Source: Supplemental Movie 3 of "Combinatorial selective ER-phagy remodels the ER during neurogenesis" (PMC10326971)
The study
The authors differentiate human H9 embryonic stem cells into neurons in culture (iNeurons, by inducible NGN2) and use imaging, proteomics and gene knockouts to study how the endoplasmic reticulum (ER) is remodelled and what part autophagy and ER-phagy receptors play.

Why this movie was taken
It follows one dilated region of an axon in a live wild-type iNeuron at day 30 of differentiation. The cell expresses TEX264-GFP (green), an ER-embedded ER-phagy receptor that can label the ER network generally, and mCherry-LC3B (mCh-LC3B, caption says red, shown as magenta), an autophagosome marker. Three panels show the same field: merge (left), TEX264-GFP (middle), mCh-LC3B (right). Spinning disk confocal; one image every 20 s according to the caption, 22 frames, played at 2 frames per second. No clock is printed. Scale bar 5 µm. No drug treatment is mentioned for this movie.

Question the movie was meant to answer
How are TEX264 and LC3B distributed in and around this dilated region, and does their distribution change over time?

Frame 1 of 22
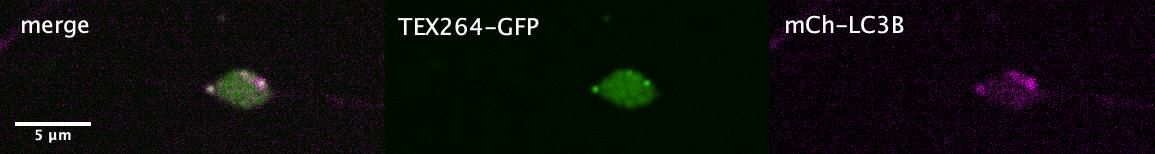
This axon holds a swelling about 3.5 µm long that is packed with ER, and autophagic structures carrying the ER-phagy receptor already sit at its edges. In axons generally, the ER is a continuous network of very thin tubules. TEX264 spans the ER membrane and binds LC3 on a forming autophagosome through its cytosolic tail, so that a piece of ER is enclosed and later degraded in lysosomes. Axonal autophagosomes usually form distally and are carried toward the soma by dynein.

TEX264-GFP fills the swelling almost evenly but is barely detectable in the axon on either side, as expected if ER membrane has accumulated here while the flanking tubules are too thin to detect. mCh-LC3B is dim and diffuse inside, probably the soluble pool, and concentrates in puncta: one at the tapered tip, a bright one at the opposite shoulder, and a weaker patch along the margin between them. The tip and shoulder puncta also contain concentrated TEX264, suggesting captured ER. Their GFP still fluoresces, so they are probably not yet strongly acidified, although overlap at this resolution could also mean ER lying against an autophagosome.

The coming frames test whether these puncta form, move or leave while the ER store persists.

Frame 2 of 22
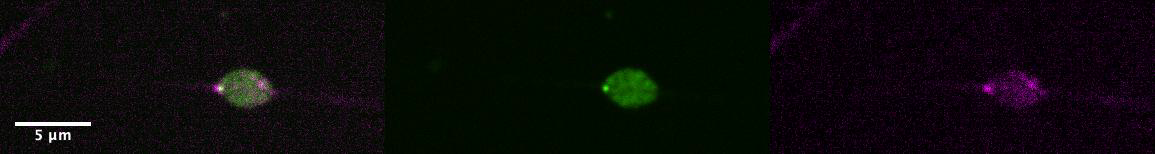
Over about 20 s the ER store persists while the autophagic structure at its tip shifts. The tip punctum stays positive for both TEX264 and LC3B and now sits closer against the swelling, which has become rounder. It has moved roughly 0.6 µm, part of it shared with a small shift of the whole swelling. Retrograde axonal autophagosomes in other neurons average about 0.2–0.45 µm/s [PMC5385568, PMC11455771] and would cover that distance in 2–3 s, so this one is probably tethered, confined where the axon narrows, or pausing, as most axonal LC3 puncta did in one of those studies [PMC11455771]. A brief run and pause between images would be missed.

At the opposite shoulder, LC3B is dimmer and the TEX264 spot no longer stands out from the surrounding ER, while LC3B at the tip is relatively stronger. The shoulder structure may have moved slightly out of focus; joint dimming of both markers fits that better than acidification, which would quench GFP but largely spare mCherry. Neither new autophagosome formation nor departure along the axon is clear yet.

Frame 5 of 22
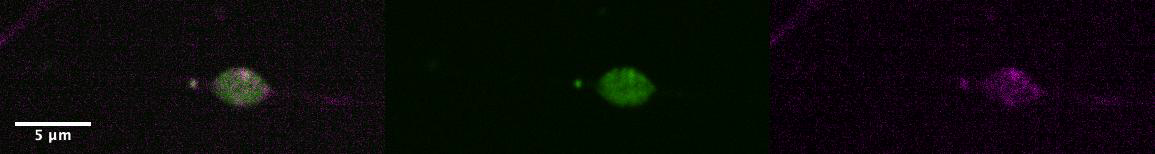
The TEX264/LC3B-positive structure at the tapered tip has now left the ER-filled swelling and entered the thin axon. Over the first 40 s it moved about half a micron outward and back while staying at the edge. Between the last two images it travelled about 1.8 µm, leaving a gap of just over a micron. Any tethering was therefore temporary. This restless pause followed by a directed step suggests motor-driven transport along microtubules, but the soma's direction is unknown, so dynein cannot be inferred.

TEX264 and LC3B leave together, supporting an autophagosome carrying captured ER, although an undetectably thin ER tubule could still link it to the swelling. LC3B dims markedly while TEX264-GFP remains visible, the reverse of what acidification would do; motion between exposures, defocus or LC3B loss could explain it.

Inside, LC3B fades at the shoulder and a patch appears along the adjacent margin, perhaps the same structure relocating. The bulk ER stays put, so only a tiny fraction has left.

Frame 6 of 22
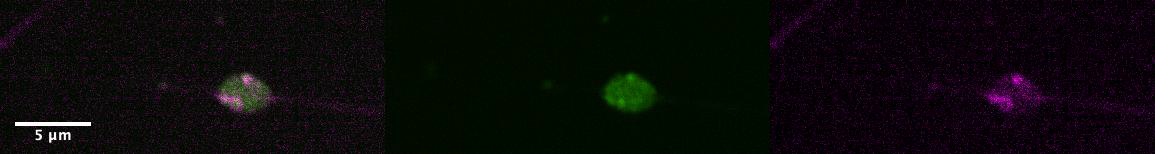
The captured-ER structure keeps moving away while LC3B-rich structures become prominent within the swelling. If the faint outlying punctum is the same one, it has travelled another 2 µm in the same direction, leaving a gap of about 3.5 µm. That sustained outward movement strengthens the case for motor transport, although an average of only 0.1 µm/s suggests short runs with pauses. It is now dim in both markers, which points to defocus rather than acidification.

Inside, mCh-LC3B brightens in the patch at the margin and in a new elongated area, about 1.5 µm long, beside the end the punctum left. TEX264 is locally enriched at both, consistent with autophagic membranes engaging ER. In other cells an autophagosome takes minutes to build, so existing structures probably moved in or came into focus as the swelling shifted by about 0.4 µm; the elongated area may be several merged by blur. The bulk ER remains.

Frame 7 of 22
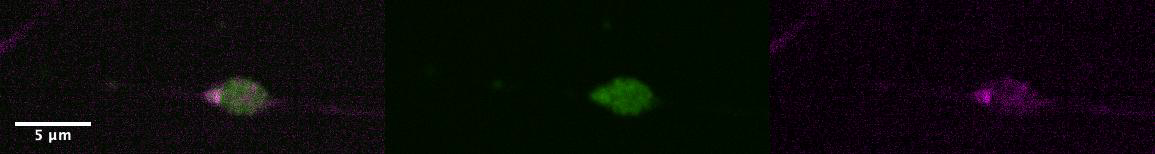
A second LC3B-rich structure now occupies the tapered exit that the first one used, while the first keeps travelling away. The elongated LC3B area seen 20 s ago is gone, replaced by a compact focus about 1 µm closer to the axon neck. Its membranes have probably slid and gathered there, since 20 s is short for building an autophagosome. TEX264 extends into the same tip, lengthening the swelling to about 4 µm, so ER may be drawn along with the autophagic membrane or may simply be shifting with the swelling. The focus has not detached.

The margin patch has faded to weak traces, through movement or defocus, so LC3B is being redistributed rather than steadily accumulating.

The departed punctum, if the same one, has gone another 3.3 µm, about 0.16 µm/s and faster than before, which strengthens the case for directed transport. It still carries both markers: TEX264-GFP is unchanged and LC3B, though weaker, stays clearly above background. Persisting GFP again argues against strong acidification, and it remains a candidate autophagosome.

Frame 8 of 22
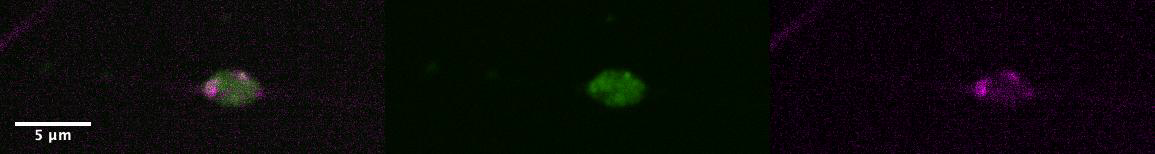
The second LC3B-rich structure pauses at the axon exit instead of following the first one out. It remains a compact focus, although the strongest TEX264 lies about half a micron beside it, so its ER cargo is uncertain. The tapered tip around it has become blunter, with the swelling back to about 3.8 µm. The earlier elongation therefore looks like a brief, reversible deformation, perhaps ER and autophagic membrane pulled toward the neck and then released.

LC3B reappears as a distinct patch along the margin, again with some TEX264. Its fading and return within 40 s suggest a persistent autophagic structure moving through the focal plane better than one dissolving and being rebuilt. A fainter LC3B spot at the opposite neck has little matching TEX264.

The presumed departed punctum has dimmed and keeps the same distance from the swelling, about 8.3 µm, so its transport has paused. Field drift does not explain everything: relative to neighbouring spots, the swelling and punctum both shift about 0.6 µm along the axon in the outward direction. This stretch of axon probably slid as a unit, perhaps under tension, and the bulk ER was carried with it.

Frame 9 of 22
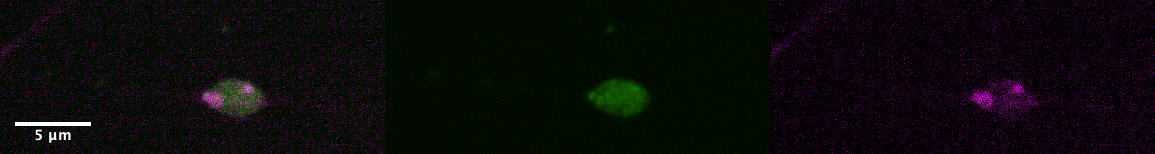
The LC3B-rich focus at the axon exit now appears as two adjoining autophagic structures, about 0.6 µm apart: one in the tapered tip, the other just inside the swelling. TEX264 overlaps both and forms a small bud at the tip, so captured or attached ER probably accompanies the outer one. They may have been stacked within the blurred focus of the last image and then slid apart. Division of a single autophagosome is possible but cannot be shown at this resolution. The outer one is now poised where the first structure left, but has not detached.

The margin patch has gathered into a compact, brighter LC3B punctum about 0.6 µm wide, with some TEX264. Its persistence supports the earlier reading of a lasting structure moving through focus, though local LC3B recruitment could contribute.

The bulk ER is retained, and nearly all of its displacement is field drift. The presumed departed punctum is barely detectable but seems to remain paused.

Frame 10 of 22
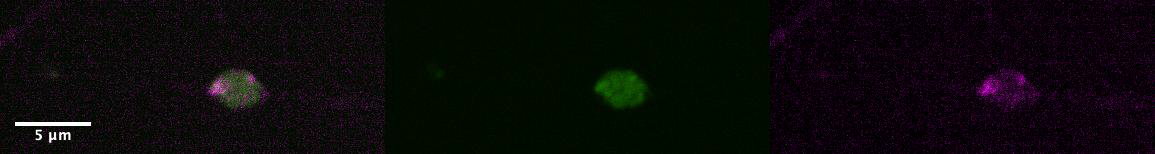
The departed structure appears to resume its journey while the next ones fail to escape. The paused punctum vanishes from its old place and a spot carrying both markers appears about 3 µm farther out, 12 µm from the swelling, beside a TEX264 spot that was there from the start. That site had almost no LC3B before, so arrival is the simplest reading, at no less than 0.16 µm/s. TEX264 and LC3B are both brighter than during the pause, so the earlier weakness was probably defocus rather than loss of LC3B. Whether it has met the resident spot or lies beside it is unclear.

At the swelling, the ER bud at the axon exit retracts, the length drops from about 4 to 3.5 µm, and the two adjoining LC3B structures blend into one slanted patch against the blunted tip. This is the second extension and recoil, so autophagosomes here may pull on the ER or remain tethered to it while motors engage briefly. Passive wobble or a focal change could look similar, and the blending does not show fusion.

The margin LC3B punctum keeps its place relative to the ER but is smaller and dimmer, which weakens the idea of progressive LC3B recruitment. The bulk ER stays put.

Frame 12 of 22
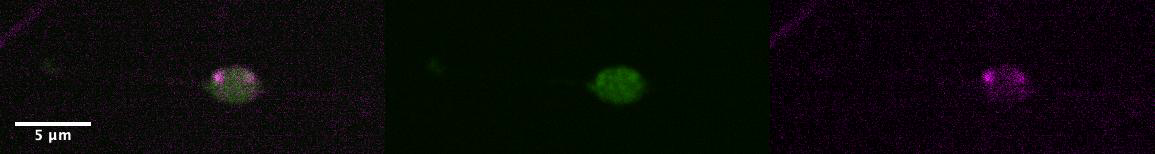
The autophagic membranes turn back from the axon exit rather than escaping. In the first 20 s the LC3B-rich patch gathered into the tip, about 1.3 µm long, as a small TEX264 bud reformed there. By now it is a compact focus roughly 0.7 µm wide that has slid about half a micron off the exit onto the adjacent shoulder, after allowing for drift. Brief, opposing motor pulls or a tether to the ER could produce this back-and-forth, as could passive jostling.

TEX264 still tapers into the neck where LC3B has left. This weakens my suggestion that autophagosomes pull out the tip: the ER can apparently hold that shape without one, perhaps where it joins the thin axonal tubules.

The margin LC3B structure blurred and then returned at nearly the same place, with TEX264, again favouring a lasting structure going in and out of focus. The focus at the shoulder shows no clear TEX264 enrichment, so its cargo is uncertain.

Far along the axon, the travelled structure proves distinct from the resident TEX264 spot: in the first 20 s the two are resolved about 0.7 µm apart, and only the newcomer carries LC3B. It then dims but stays there, so it has stopped beside the resident spot without visibly fusing.

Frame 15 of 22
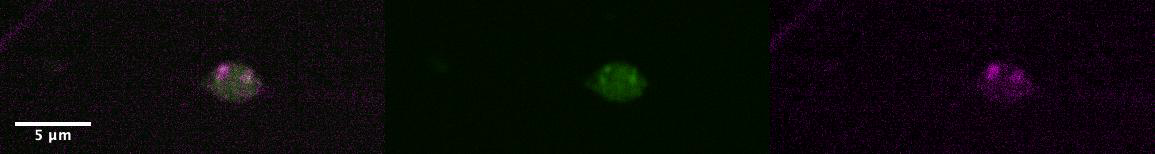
The autophagic structures are recycled within the swelling rather than exported. The LC3B-rich focus makes another excursion into the axon exit in the first 20 s, accompanied by slight TEX264 enrichment, as the swelling lengthens to about 4 µm. It then withdraws, broadens, and by now sits back on the shoulder while the swelling shortens to about 3.5 µm. This repeated approach and retreat fits short, opposing motor pulls or a tether better than steady transport, though passive shape changes could also carry it.

The margin structure persists throughout and now lies slightly further inside, so the two LC3B foci are about 1.5 µm apart instead of 2.2. Discrete TEX264 spots coincide with both, suggesting captured or closely apposed ER. That makes the shoulder focus's earlier lack of visible TEX264 enrichment weak evidence against ER cargo, if it is the same structure.

TEX264 again tapers into the exit without LC3B there, and the bulk ER remains in place.

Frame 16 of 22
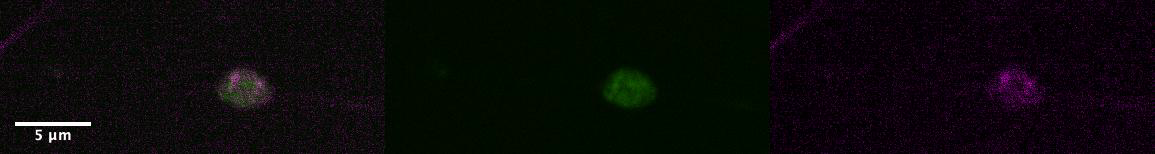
The two autophagic structures stay inside the swelling and keep their places relative to the ER, so the back-and-forth movement pauses here. LC3B still peaks at the shoulder and, more weakly, at the margin structure, still roughly 1.6 µm apart, but both foci are dimmer and more diffuse. The discrete TEX264 spots that matched them have also faded, leaving somewhat stronger TEX264 between and beside the LC3B-rich areas.

Loss of contrast in both markers at once most simply means that the structures moved partly out of focus. Acidification would dim GFP while largely sparing mCherry, and 20 s is short for dismantling two autophagosomes, although some LC3B release cannot be excluded.

The swelling itself slides about 0.6 µm back along the axon, away from the exit, while neighbouring spots show no such lengthwise shift; only its sideways movement is field drift. It carries its ER and LC3B foci with it, as an axon segment under changing tension might.

The ER also loses its tapered tip and rounds up to about 3.4 µm, so that taper is reversible or visible only in some focal planes. The bulk ER store remains, and no new departure is visible.

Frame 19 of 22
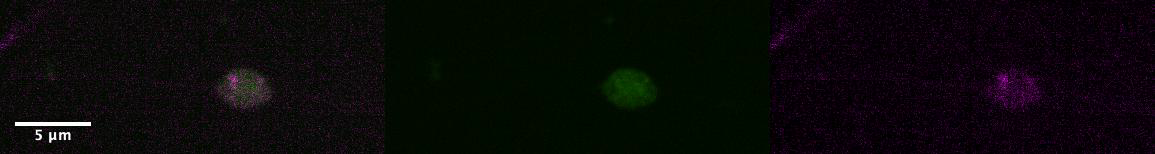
The autophagic structure on the shoulder by the axon exit stays parked within the swelling. Its LC3B gathers into a bright, compact focus in the first 20 s, blurs by the next image, then returns smaller and dimmer at nearly the same place relative to the ER. That quick recovery supports one lasting structure moving through focus, and weakens the idea that it was being dismantled one image earlier. It makes no new excursion into the exit, so it is probably tethered or without sustained motor pull.

TEX264 is not clearly enriched at the focus, even when LC3B is strongest, so its ER cargo remains uncertain. The margin structure is no longer distinct, by defocus or movement, and its fate is unclear. LC3B briefly strengthens near the opposite neck, without a resolvable departure.

The bulk ER persists, but TEX264 looks smoother and somewhat dimmer. Defocus or bleaching explains this more simply than ER degradation within a minute.

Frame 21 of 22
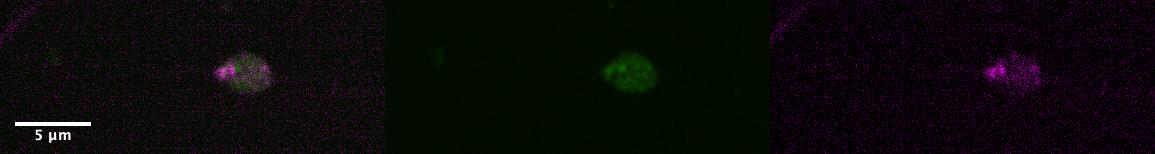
The autophagic structures return to the axon exit, so the parking I described was only a pause. LC3B is weak at the shoulder in the first 20 s, while a spot stands out on the opposite side of the swelling. By now LC3B is bright in the tapered tip, in two adjoining foci spanning about 1.3 µm. That is too quick for building new autophagosomes, so existing ones probably slid in from the shoulder or came back into focus. The opposite spot persists more dimly. It lies inside the swelling, close to where the margin structure sat earlier, so that structure has probably come back into view; a separate one cannot be excluded.

TEX264 is concentrated with the outer focus, consistent with captured ER. Its other bright spot lies just inward of the inner LC3B focus, which could be ER beside an autophagosome or movement between exposures.

TEX264 is lumpier and the tip tapers, as sharper focus would give, but its overall level barely recovers and remains below half of the starting value. The diffuse LC3B inside has dropped only about 10%, which defocus would also have dimmed, so GFP bleaching best explains the decline. The tip cluster has not detached, and the bulk ER remains.

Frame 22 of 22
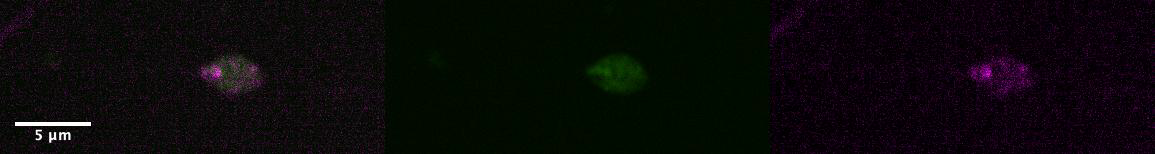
The movie ends with autophagic structures still held at the axon exit and the ER store intact. The two adjoining LC3B foci persist in the tapered tip about 0.8 µm apart, slightly farther than 20 s ago, but the inner one is now brighter and the outer one has dimmed. That favours two structures shifting in position or focus, though some LC3B redistribution is possible. The swelling lengthens to about 4 µm, another of its reversible extensions, and shifts about 0.6 µm along the axon toward the exit side; nothing detaches. The LC3B spot on the opposite side also persists at the margin structure's earlier place, supporting one lasting structure there.

TEX264 still extends into the tip but no longer stands out at the outer focus, so captured ER there is less certain. Its overall level fits the steady bleaching seen throughout better than ER loss.

Over about 7 min, one structure positive for both markers leaves, travels about 10 µm in two runs and is still parked, faintly, beside the resident TEX264 spot, while others repeatedly approach the exit and retreat. The swelling looks like a lasting ER reservoir visited by mobile autophagic membranes; delivery to lysosomes is not shown.

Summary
The axonal swelling, about 3.3–4.2 µm long, stores ER while mobile autophagic structures work at its edges. TEX264, which can tether ER to LC3 on forming autophagosomes, fills it throughout, whereas mCh-LC3B is dim inside with a few bright foci. At 0 s one focus positive for both markers sits at the tapered axon exit. It leaves between 60 and 80 s, moves outward at 0.1–0.16 µm/s until about 120 s and pauses some 8–9 µm from the swelling. Between 160 and 180 s it apparently runs another 3 µm, then parks about 12 µm away beside a resident TEX264 spot until the end. From 100 s other LC3B-rich structures appear near the exit. They approach it and withdraw repeatedly (120–280 s), rest on the adjacent shoulder (about 280–360 s), and return by 400 s without detaching. Another LC3B structure recurs at the far margin. Changes within 20 s are too fast for building autophagosomes, so movement and focus probably explain most of them. The bulk ER persists to 420 s. TEX264 fades steadily by about 55% while the diffuse LC3B inside loses only about 10%, which fits GFP bleaching better than defocus or ER loss. Lysosomal delivery is not shown.

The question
The movie answers this partly. The distributions are clear: TEX264 occupies the whole swelling with local enrichments, and LC3B concentrates in a few peripheral or exit-side foci, some coinciding with TEX264 (frames 1, 6, 9, 15). They also change differently: LC3B foci rearrange within 20–40 s, while the bulk TEX264 stays in place (frames 6, 10, 16, 22). One structure carrying both markers leaves (frames 4–7) and can probably be followed to its parking place (frames 10, 11), though its identity across the 20 s gaps is inferred. Whether the TEX264 spots are enclosed ER, how new autophagosomes form, and whether the ER is degraded remain open. Focus changes, 20 s sampling and a single swelling limit the answer.

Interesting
1. Autophagic structures repeatedly approach the exit and retreat (120–280 s, again by 400 s). Opposing motors or an ER tether could hold them back. Confidence is moderate for the movement, low for the cause. Faster volumetric imaging with microtubule labelling and dynein or kinesin inhibition would test this.

2. The exit taper extends and recoils, sometimes without LC3B there (220 and 280 s), and the whole swelling slides 0.6–1.3 µm back and forth along the axon relative to neighbouring spots (120–140, 260–300 and 400–420 s). ER continuous with thin axonal tubules, or changing axon tension, may shape it, rather than autophagosomes pulling. Confidence is moderate for the sliding, low for the cause. A luminal ER marker with super-resolution imaging, photobleaching to test continuity, and a membrane or microtubule label would help.

3. The departed structure runs, pauses, runs again and then parks beside a TEX264 spot that lacks LC3B (180–420 s), keeping both markers. The site may be a place where transport stalls or where it contacts local ER, or the pairing may be chance. Confidence is moderate for the arrival, low for its meaning. A lysosome marker, a pH-resistant TEX264 tag and many tracked departures would distinguish these.

